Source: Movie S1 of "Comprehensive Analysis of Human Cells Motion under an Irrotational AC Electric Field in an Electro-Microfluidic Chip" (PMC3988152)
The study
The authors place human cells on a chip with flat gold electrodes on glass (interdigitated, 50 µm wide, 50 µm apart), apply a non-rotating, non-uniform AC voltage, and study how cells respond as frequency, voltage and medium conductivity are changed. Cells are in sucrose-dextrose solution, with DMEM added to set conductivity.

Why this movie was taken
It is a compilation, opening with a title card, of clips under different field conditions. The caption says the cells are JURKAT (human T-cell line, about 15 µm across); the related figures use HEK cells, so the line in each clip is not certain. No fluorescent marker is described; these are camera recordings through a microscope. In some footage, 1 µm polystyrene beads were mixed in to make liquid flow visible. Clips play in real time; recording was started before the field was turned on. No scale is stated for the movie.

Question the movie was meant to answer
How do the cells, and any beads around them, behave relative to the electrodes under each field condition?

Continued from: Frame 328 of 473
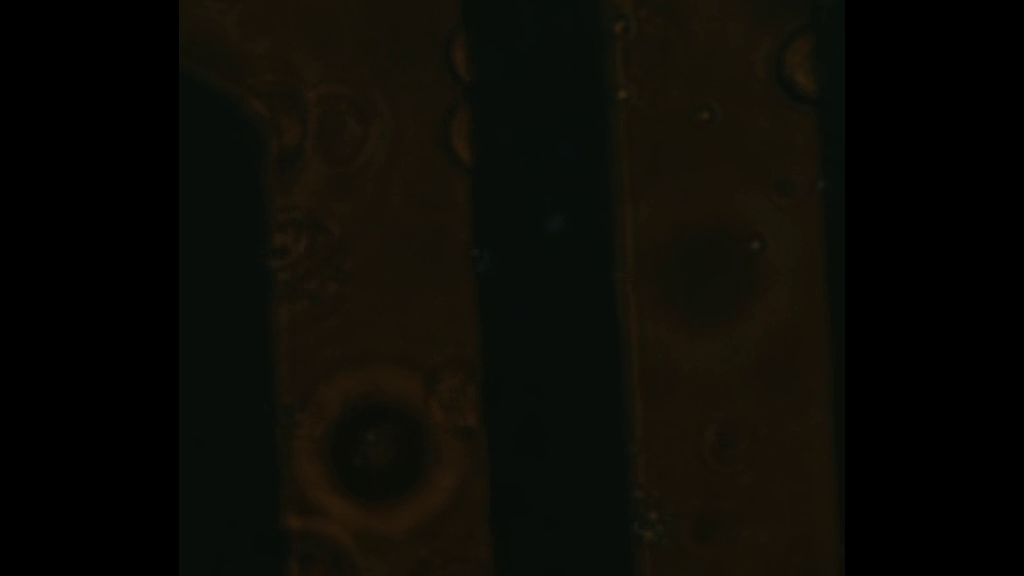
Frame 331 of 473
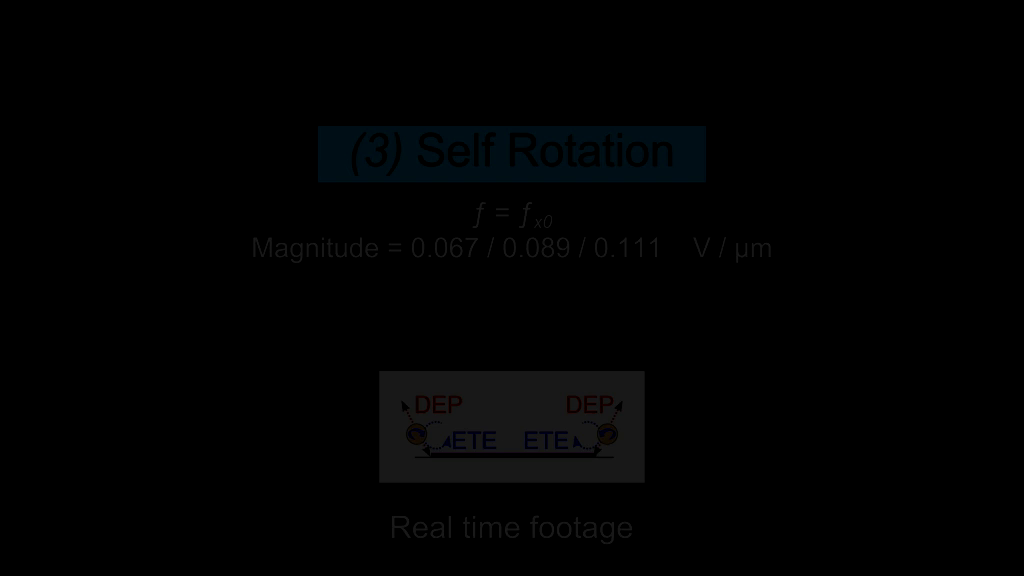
The cells face a stepped-field test next, but no cell is visible yet. The rotation clip faded with its edge cells intact in outline and no new movement to judge. The new card keeps the drive at f_x0, presumably crossover, and lists 0.067, 0.089 and 0.111 V/µm; the first matches the clip just shown.

The series could help separate causes of turning. If electrothermal shear spins the cell, its rate should rise roughly with the fourth power of voltage, about threefold and then 7.5-fold over the first setting. Electrical torque on the polarized cell should follow the square, giving only about 1.8-fold and 2.7-fold.

Membrane voltage rises linearly, by about two-thirds overall, so a large cell could approach electroporation at the top setting. Ion leakage would then shift its crossover, so a cell that swells or leaves its balanced position would suggest damage, although stronger flow could also dislodge it.

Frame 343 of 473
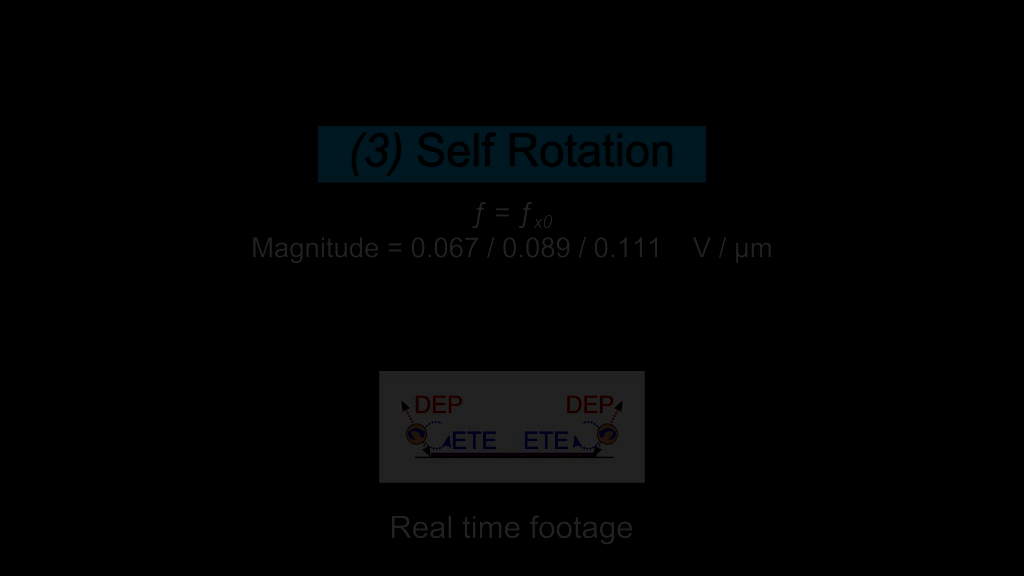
The cells have not yet been shown under the stepped fields: only the explanatory card brightens and fades, so nothing new can be said about rotation, position or membrane damage.

The card pairs one frequency and one force sketch with all three strengths, implying that each cell should stay balanced at the electrode edge while only its spin changes. That is reasonable because crossover depends on the membrane, cytoplasm and medium rather than on voltage. It would fail if heating raised the medium's conductivity or if membrane pores let ions out, either of which could make a balanced cell drift.

At this scale viscosity overwhelms a cell's inertia, so its spin should follow the local flow or electrical torque almost at once. Because the footage is in real time, an abrupt change in spin at each step would point to the field, whereas a gradual change would suggest slower heating or damage.

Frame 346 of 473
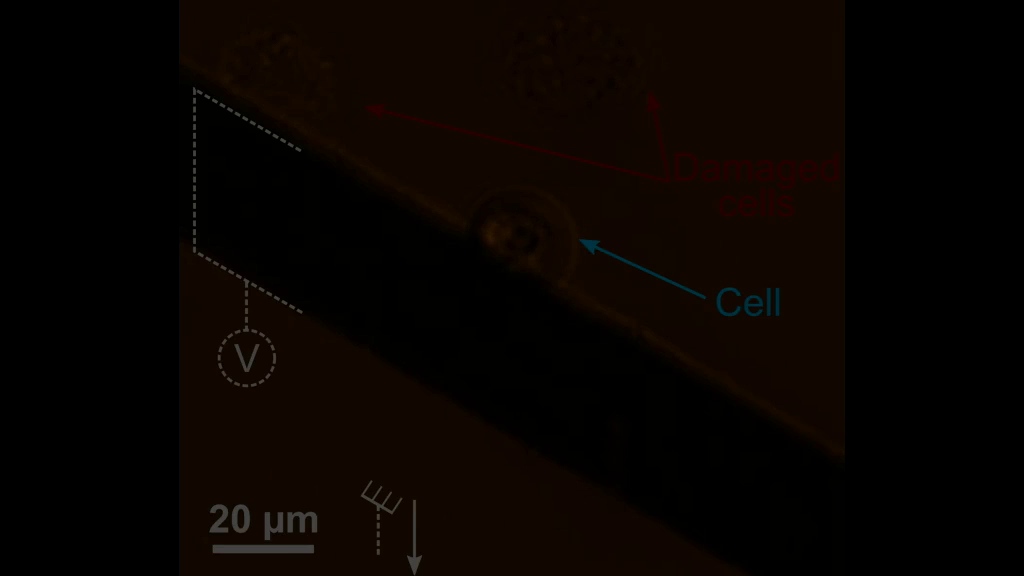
A cell with a distinct outline now sits at the edge of the energised electrode beside two labelled damaged cells, giving the stepped-field test a built-in comparison. The damaged cells are granular patches with no crisp rim, and one spans about 30 µm against roughly 20 µm for the labelled cell. Swelling and loss of cytoplasm after membrane failure would explain that, although they may also be spread or out of focus. The damage precedes this clip, so its cause is unknown.

A leaky membrane cannot hold charge or retain ions, so the damaged cells should polarize weakly and lack the labelled cell's crossover. Spin confined to the labelled cell could therefore suggest electrical torque, but its position in the edge flow and any sticking of the remnants would also matter.

The labelled cell's off-centre granules offer a rotation mark. The faint ring around its core could be its membrane, early swelling or a diffraction halo. The clip is still fading in, so no turning can be judged.

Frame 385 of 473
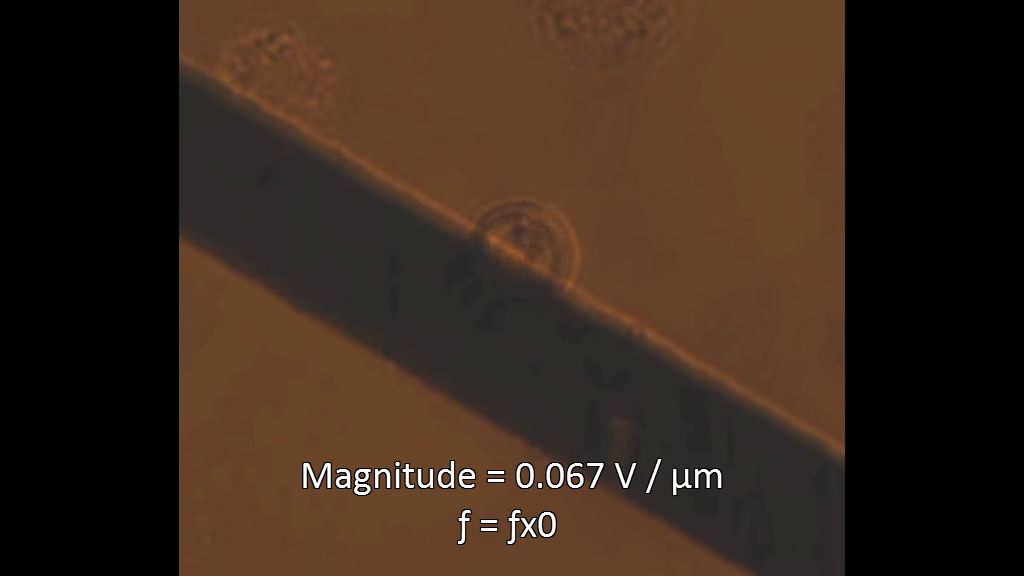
The intact cell is rolling in place at the first field step, held near zero net dielectrophoresis while edge flow or electrical torque turns it. A dark core with bright granules appears away from the metal, moves toward it and fades, and the same pattern returns about 13–14 frames later. The core never sweeps back between passes, so full turning fits better than rocking. The neighbouring damaged cell stays equally sharp throughout, which argues against a focus cycle. One period cannot separate the voltage laws; the next steps can. The outline shifts about 2–3 µm further onto the metal as the clip starts to play, then wobbles there, and the cell creeps about 1 µm along the edge by the end, so its balance may not be exact.

The damaged cell in the gap drifts about 12 µm, almost straight away from the electrode, slowing as it goes. Having probably lost its membrane barrier, it may simply be following liquid flow, though residual negative dielectrophoresis would also weaken with distance. The damaged cell at the edge stays put, perhaps stuck, with no clear turning, but its fine granules would hide slow rotation.

The intact cell's outer ring does not widen, which weakens my early-swelling explanation and favours a membrane boundary or halo.

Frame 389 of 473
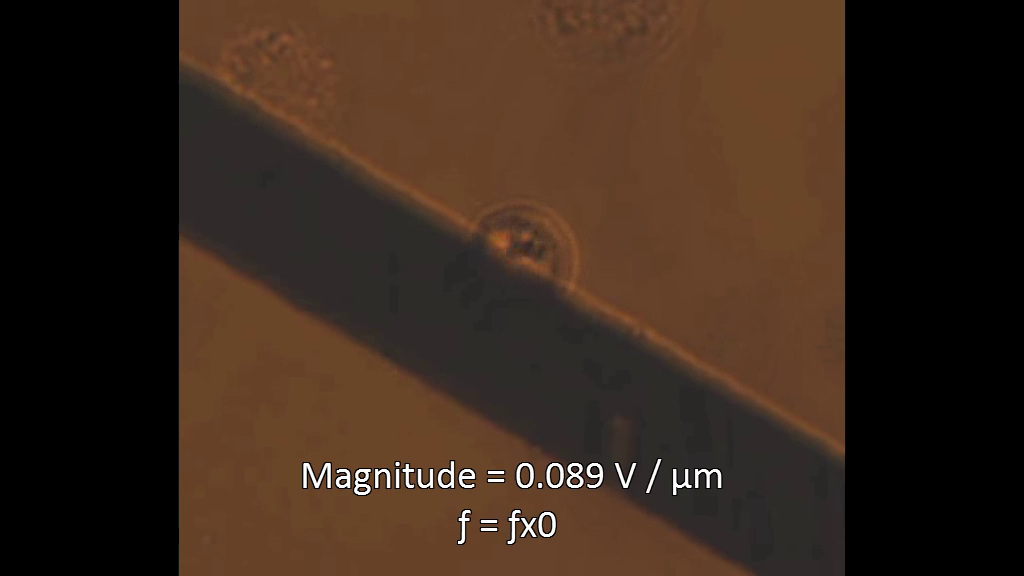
The intact cell stays balanced at the electrode edge as the field steps up by about a third, and it is still rolling in place. Its dark core and bright clump come round a third time and shift over successive views toward the metal, as on the two earlier passes, so the face in focus repeatedly turns toward the electrode. This pass comes about 13 frames after the last one, the same spacing as before. Most of that turn preceded the new caption, so the interval is too short to tell whether the spin will rise about 3.1-fold, as expected from electrothermal shear, or 1.8-fold, as expected from electrical torque.

Holding position across the edge supports a crossover that does not depend on voltage, with no sign yet of a shift from heating or leakage. The rim does not widen, so the cell shows no swelling so far. The damaged cell in the gap keeps drifting slowly away from the electrode, without an evident jump in speed, while the one at the edge stays put.

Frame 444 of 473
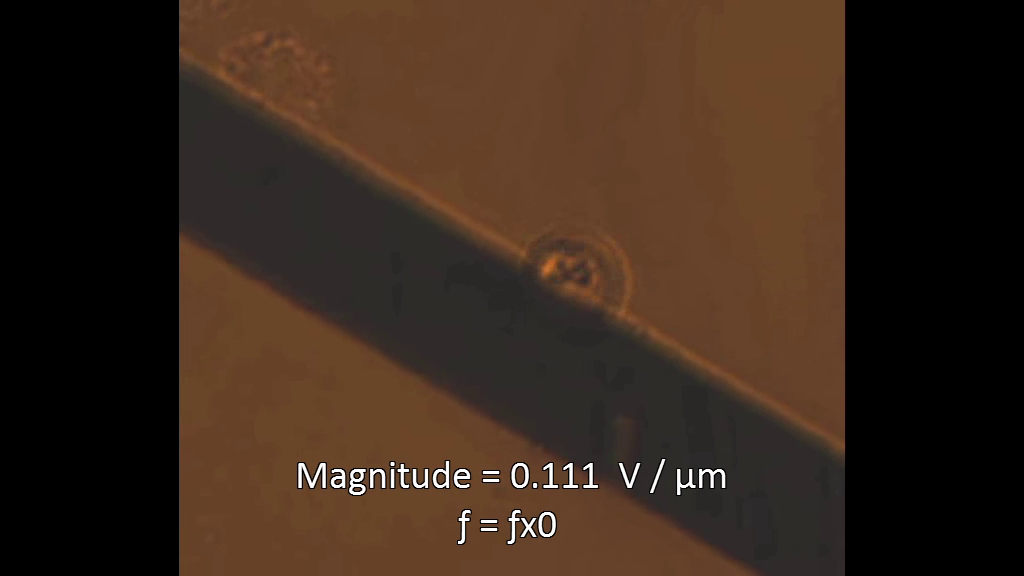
The intact cell spins faster at each field step, and the increase favours a torque rising with the square of the field over Joule-heated electrothermal shear. Its dark core and bright granules came round every 13–14 frames at 0.067 V/µm; they now return about every 6.5 frames at 0.089 V/µm and about every 5 at 0.111 V/µm. That is roughly 2.1-fold and 2.8-fold faster, close to the square law's 1.8 and 2.7 and, at the top step, far from the fourth-power 7.5. Electrical torque on the polarized cell would do this; in other work, cells do turn in non-rotating fields (PMC6190232). Electro-osmotic rolling, which also follows the square of the field, remains possible, and electrothermal flow scales with the fourth power (PMC10971919). The fastest turns span few frames, so the ratios are approximate.

The cell also slides about 11 µm along the electrode. It was already creeping before this step, keeps a steady pace through 0.089 V/µm, and nearly stops soon after 0.111 V/µm begins. Because it stops while the spin is fastest, rolling probably does not drive the slide; slow flow along the electrode is likelier.

The rim does not widen, so the cell shows no swelling. The damaged cell in the gap leaves the view, mainly away from the electrode. The one at the edge remains put, probably stuck.

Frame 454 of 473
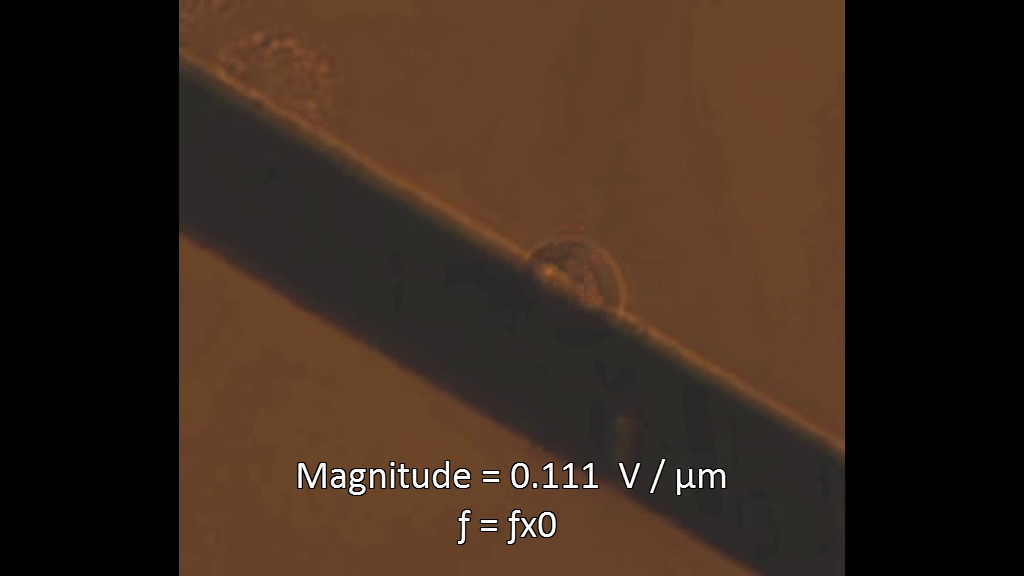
The intact cell keeps turning at the strongest field, now parked along the electrode edge. Its granules follow a cycle: a bright clump with dark spots flattens into a band against the metal, fades, and returns after four to five frames, for two more turns in this interval. That spacing keeps the spin near 2.8 times its rate at the first step, again close to the square of the field and well below the 7.5-fold expected from electrothermal shear.

The outline bobs in and out by about 2–3 µm once per turn. An uneven cell rolling about an off-centre axis would wobble like this, and an off-centre nucleus is a likely cause. The outline ends closer to the metal only because the view catches that phase of the wobble.

No swelling or rupture appears, although this field could nominally put over 1 V across the membrane. Near crossover the membrane has less time to charge each half-cycle than at 1 kHz, which may help it survive, but small pores would be invisible. The damaged cell at the edge stays put without clear turning. That fits loss of electrical torque with loss of the membrane, but sticking would look the same.

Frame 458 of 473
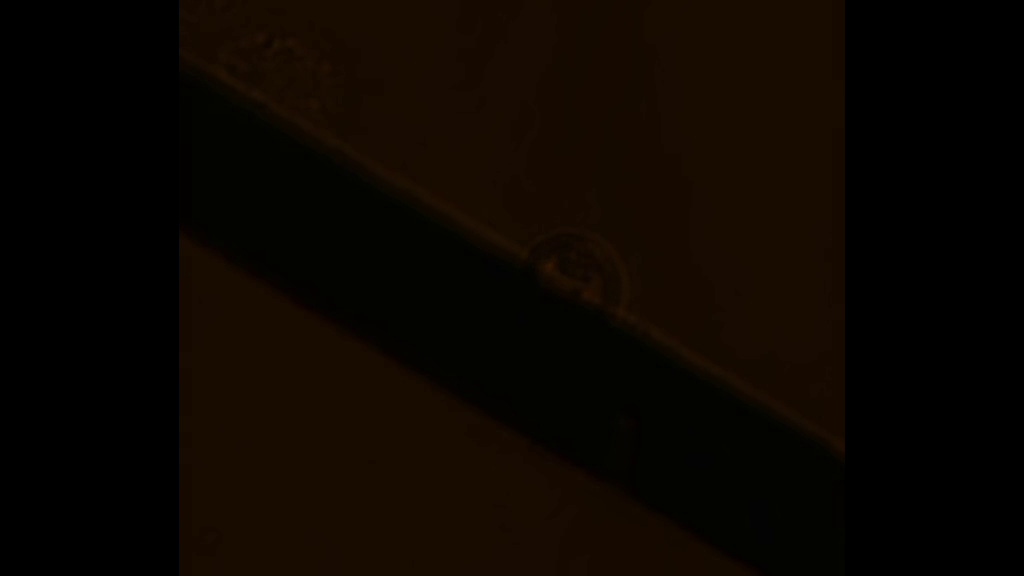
The intact cell finishes the strongest field step still balanced at the electrode edge and still turning. Its bright material and dark core come round once more, about five frames after the last pass, so the spin has neither slowed nor sped up within this step. The clip's fade dims the whole scene but would not bring the core back on schedule. A steady rate at constant field argues against gradual heating as the main driver.

The rim has not visibly widened or broken, so the cell has kept its boundary through all three strengths, unlike the cells that swelled at 1 kHz and 0.178 V/µm. Both the weaker field and the reduced membrane charging near crossover could explain that, and small pores remain possible.

The damaged cell at the edge again does not move. The footage ends without showing the field switched off, so whether turning stops with it is untested. The rise of spin with roughly the square of the field favours electrical torque over Joule-heated flow, but a roll driven by electro-osmosis could follow the same law.

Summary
Each cell is conductive cytoplasm inside a thin insulating membrane. Field frequency sets whether the membrane shields that interior, and so whether the cell is repelled from or drawn to electrode edges; field-driven flow, torque and membrane damage compete with this.

At 1 kHz and 0.178 V/µm (frames 85–132), two cells shuttled between electrodes, at times in opposite directions, probably carried by flow. Both swelled: the smaller lost its outline and left debris, while the larger's fate was cut off. At 0.022 V/µm (frames 150–242), one cell left the electrode at 1 kHz and returned at 200 kHz, while debris hardly moved, fitting negative then positive dielectrophoresis. At f_x0, presumably crossover, and 0.067 V/µm (frames 257–328), edge cells were neither captured nor expelled; one probably turned, and two neighbours rolled or rocked out of step. In the stepped series to 0.111 V/µm (frames 346–458), an intact-looking cell kept to its edge, spun faster at each step, slid about 13 µm along the electrode and did not visibly swell.

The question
The movie answers this in good part. One cell reverses clearly, off the edge at 1 kHz (frame 204) and back at 200 kHz (frame 235). Swelling and loss of a cell's outline at 1 kHz and 0.178 V/µm are also clear (frame 132), but flow as the transporting force is inferred, without labelled beads. Near crossover, edge holding is visible (frames 257–328 and 346–458). In the stepped series the same internal pattern returns about every 13.5, 6.5 and 5 frames at 0.067, 0.089 and 0.111 V/µm. The spin therefore rises about 2.1-fold and 2.8-fold, near the square of the field (1.8 and 2.7) and, at the top step, far from the fourth power expected of electrothermal flow (7.5). The in-focus face turns toward the metal. Some beads streaked or exchanged places at edges while others stayed put, so they report flow only partly. Few cells, one measured spin series, no field-off control and uncertain cell line and medium conductivity limit generality.

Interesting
1. The smaller cell, about 13.5 µm wide, failed before the larger one of about 20 µm, while a neighbour barely changed (frame 132). Induced membrane voltage rises with radius, so size alone predicts the opposite order; membrane state, local field or path may matter more. I am confident of the difference, not its cause. Propidium iodide, measured cell sizes and larger osmolytes to oppose swelling would test electroporation and colloid-osmotic lysis.

2. The intact cell slid along the electrode, then nearly stopped just as its spin became fastest (frames 389–444), so rolling probably did not drive the slide. One damaged cell left the gap and another stayed. Membrane loss may free a cell from dielectrophoretic holding, leaving flow and adhesion to decide. The motions are clear; the explanation is tentative. Beads at known heights, anti-adhesive coating and deliberately permeabilised cells would test it.

3. The spin's near-square dependence on field (frames 346–458) favours electrical torque on an uneven cell over Joule-heated flow, and the outline bobbing once per turn suggests an off-centre nucleus. I am confident of turning and of the trend, less sure of the cause, because electro-osmotic flow follows the same law. Nuclear and membrane dyes, fast imaging with the field switched off, and cell-sized beads as controls could separate flow shear from electrical torque.

